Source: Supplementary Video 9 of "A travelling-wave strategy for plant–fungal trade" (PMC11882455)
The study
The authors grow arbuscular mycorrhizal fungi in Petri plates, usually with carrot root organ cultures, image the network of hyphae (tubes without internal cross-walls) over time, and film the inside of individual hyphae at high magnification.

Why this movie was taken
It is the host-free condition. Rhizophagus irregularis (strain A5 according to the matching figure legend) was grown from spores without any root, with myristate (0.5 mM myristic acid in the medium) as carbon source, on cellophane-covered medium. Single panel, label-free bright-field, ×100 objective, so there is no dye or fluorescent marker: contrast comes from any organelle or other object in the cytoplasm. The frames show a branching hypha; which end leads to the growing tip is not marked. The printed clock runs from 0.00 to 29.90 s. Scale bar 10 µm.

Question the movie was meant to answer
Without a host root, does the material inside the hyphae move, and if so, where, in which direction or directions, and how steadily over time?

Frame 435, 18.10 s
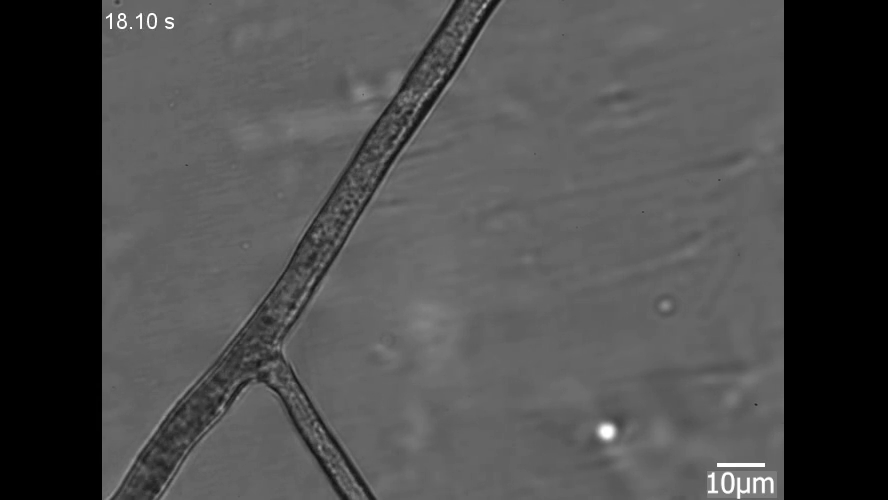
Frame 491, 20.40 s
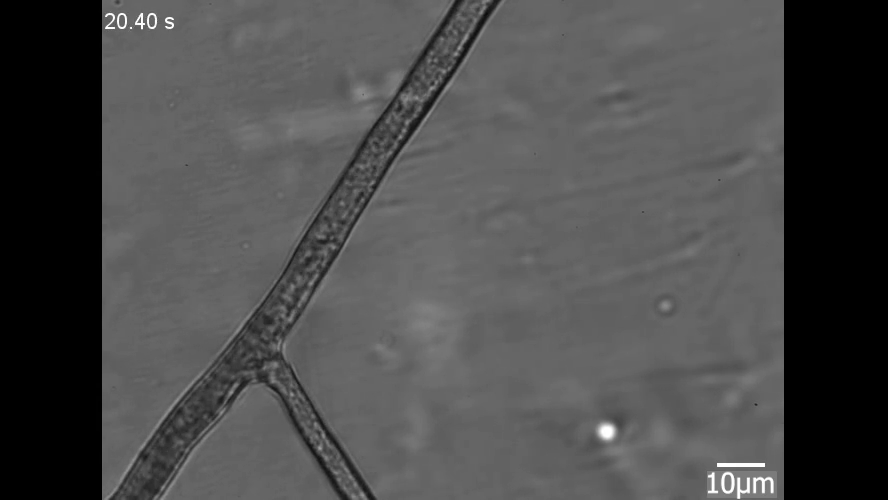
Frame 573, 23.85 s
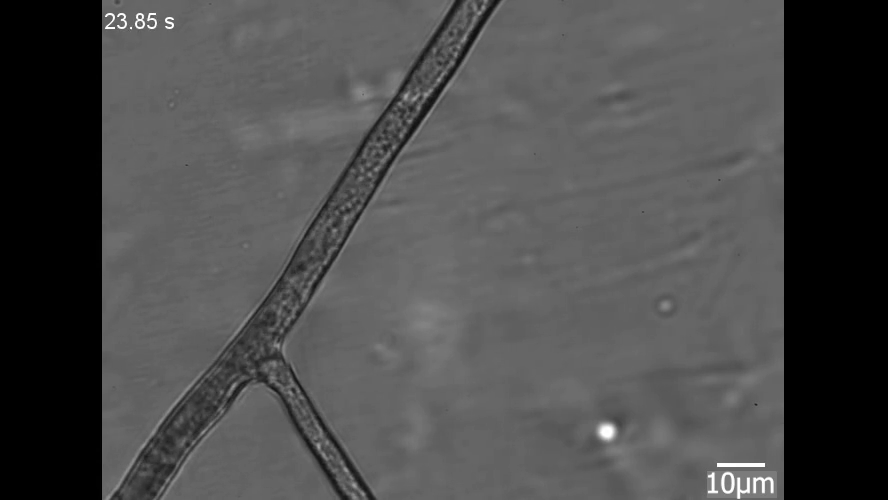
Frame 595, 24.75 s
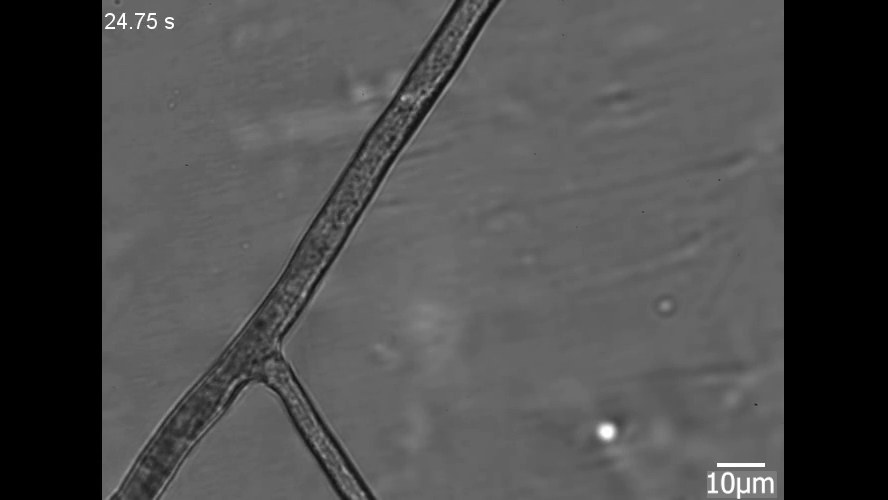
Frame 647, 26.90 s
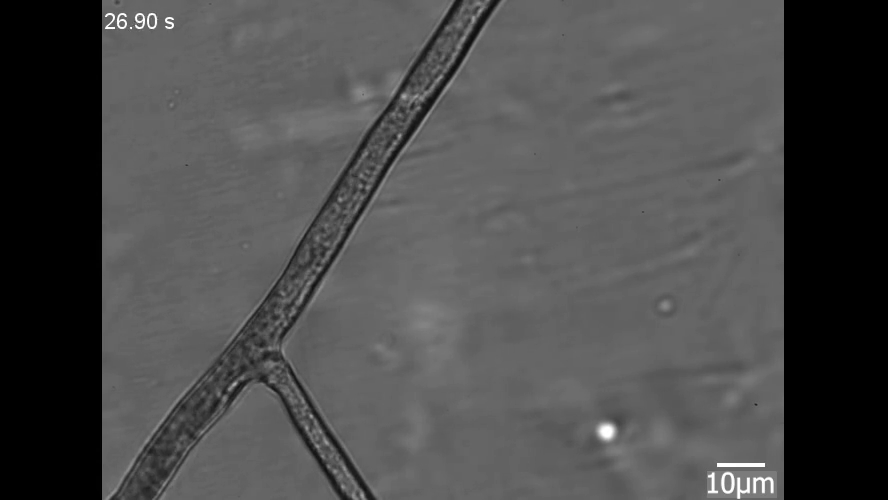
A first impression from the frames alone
The net stream reverses jointly and repeatedly within seconds, without a host. Seen: tracked net motion turns at about 19, 23.5 and 26.5 s, on both sides of the junction within about 0.3 s. Successive one-way runs last about 13-14 s (from the turn at about 5.4 s), 4.5 s and 3 s, and the last is cut off by the end of the recording. Established: water in connected tubes responds almost at once to pressure differences, while separate motor populations need not switch together. Inference: a fluctuating pressure difference outside the field pushes the cytoplasm to and fro. Growth pulses, local water uptake, vacuole volume changes or transient blockage elsewhere could cause it. The background asks about steadiness but does not predict seconds-scale joint switching. There are too few turns to claim a rhythm or a real shortening of the runs.

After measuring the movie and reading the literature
Rootless fungal tube flow reverses together across junction
In one film of a root-free mycorrhizal fungus, the net drift of the tube contents on the two thick sides of a branch point turned around together at three of four turns, much as already described in root-connected fungus.

What drives this flow was not tested. No osmotic or inhibitor experiment exists here, there is one host-free movie, and my test for bulk flow failed in the first part of it.

What is seen is solid. I stabilised the movie and measured net movement along three tubes. Towards the lower left as positive, the upper thick arm turns at 5.2, 19.0, 23.6 and 26.5 s and the lower at 1.5, 18.6, 23.6 and 26.3 s. Three of four turns match within 0.4 s; no circular shift of one arm matched more than two. Bootstrap lags all include zero. Background motion stays within 0.13 um/s.

Much does not follow the simple picture. The first turn is not shared. A counter-stream persists along one wall of the upper arm, only about two thirds of that arm reverses at 20-23 s, and its part next to the junction lags. The thin side branch shares one turn of four and mostly drains into the junction.

If fluid carries everything, the slow and fast edges of the velocity distribution should shift together. After 17 s they do, in both thick arms, and the dominant velocity slides through zero. Between 5 and 17 s they do not, and in the lower arm they tend to move apart. So bulk flow is a good reading of the three shared turns, and opposed streams changing speed or weight are as good before them. A fluctuating pressure difference remains a guess: connected, nearly incompressible contents would turn together under any driver. Adding the side branch hardly improves prediction of the lower arm (0.933 against 0.923).

Among four hosted junctions, one (Video 5c) shares three of three turns, one (Video 6) turns once in three arms spread over 1.5 s, and two show no shared turn. The behaviour is thus neither universal nor special to the host-free state.

The source paper reports abrupt direction switching, says flows in this very movie are similarly rich, marks reversals in hosted kymographs and shows zero-lag correlated flow along a hypha. Its myristate kymograph is described only as bidirectional, and its other host-free figure shows network density, not flow. The nearest earlier paper, on the same strain with a host, already describes flows reversing within seconds, several times in 30 s (PMC6584331).

What is left as new is small: measured joint timing at one junction of one mycelium without a root. It shows that a root is not needed for fast reversals, and nothing about rhythm or cause.

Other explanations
1) Motor-driven streams changing weight without bulk flow: about 20% for the late turns. For: opposed streams are visible, the edges do not shift together before 17 s, the counter-stream and near-junction part do not follow fully. Against: late joint shift of both edges and continuous passage through zero.
2) Bulk fluid dragged by motors elsewhere in the connected tube: about 20%, a form of bulk flow; predicts the same timing; untested without inhibitors.
3) Preparation-induced pressure change (drying, lamp heating, disturbance, a leaking hypha): about 10-15%; cannot be excluded in one movie; reversals being common in published recordings speaks weakly against.
4) Stage or image motion: under 1%; background at most 0.13 um/s.
5) Something special to the host-free state, or a rhythm: unsupported; a hosted junction does the same 3 of 3 times and three turns define no period.

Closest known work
Nearest: PMC6584331 (opened at keyword passages), R. irregularis A5, hosted: 'oscillatory flows in individual hyphae reversing direction at intervals on the order of seconds', and Video S1 with several inversions of bulk streaming in 30 s. Same: strain, timescale, brightfield. Differs: host root present, no timing of two arms at a junction. 
PMC11882455 (source, opened): hosted reversals and zero-lag correlated flow; host-free 'similarly rich'.
PMC6775453 (opened): oomycete nuclei carried passively or moved actively; cites osmotic reversal of nuclear flow in Neurospora.
PMC10964749 (opened): host-free AM hyphae show reversible cytoplasmic retraction with septa, 30 min or more per step; another process.
PMC8027207 (opened): flow videos; passages found do not describe reversal.
PMC2794216: not in the open collection, not read.
Left as new: measured joint timing at one junction without a root.

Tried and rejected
Camera drift as cause (rejected). All three arms switching jointly (rejected). A shared first turn (rejected). Bulk shift throughout the movie (rejected before 17 s). Flux balance as evidence of incompressibility (uninformative). The Video 5 correlations in a check included frozen tails after 20 s (c) and 40 s (d); recomputed on live frames: c 0.96, d 0.38 instead of 0.98. Rhythm or shortening runs: too few turns. Searches in checks found no host-free report of joint reversal in the open collection, which is incomplete.

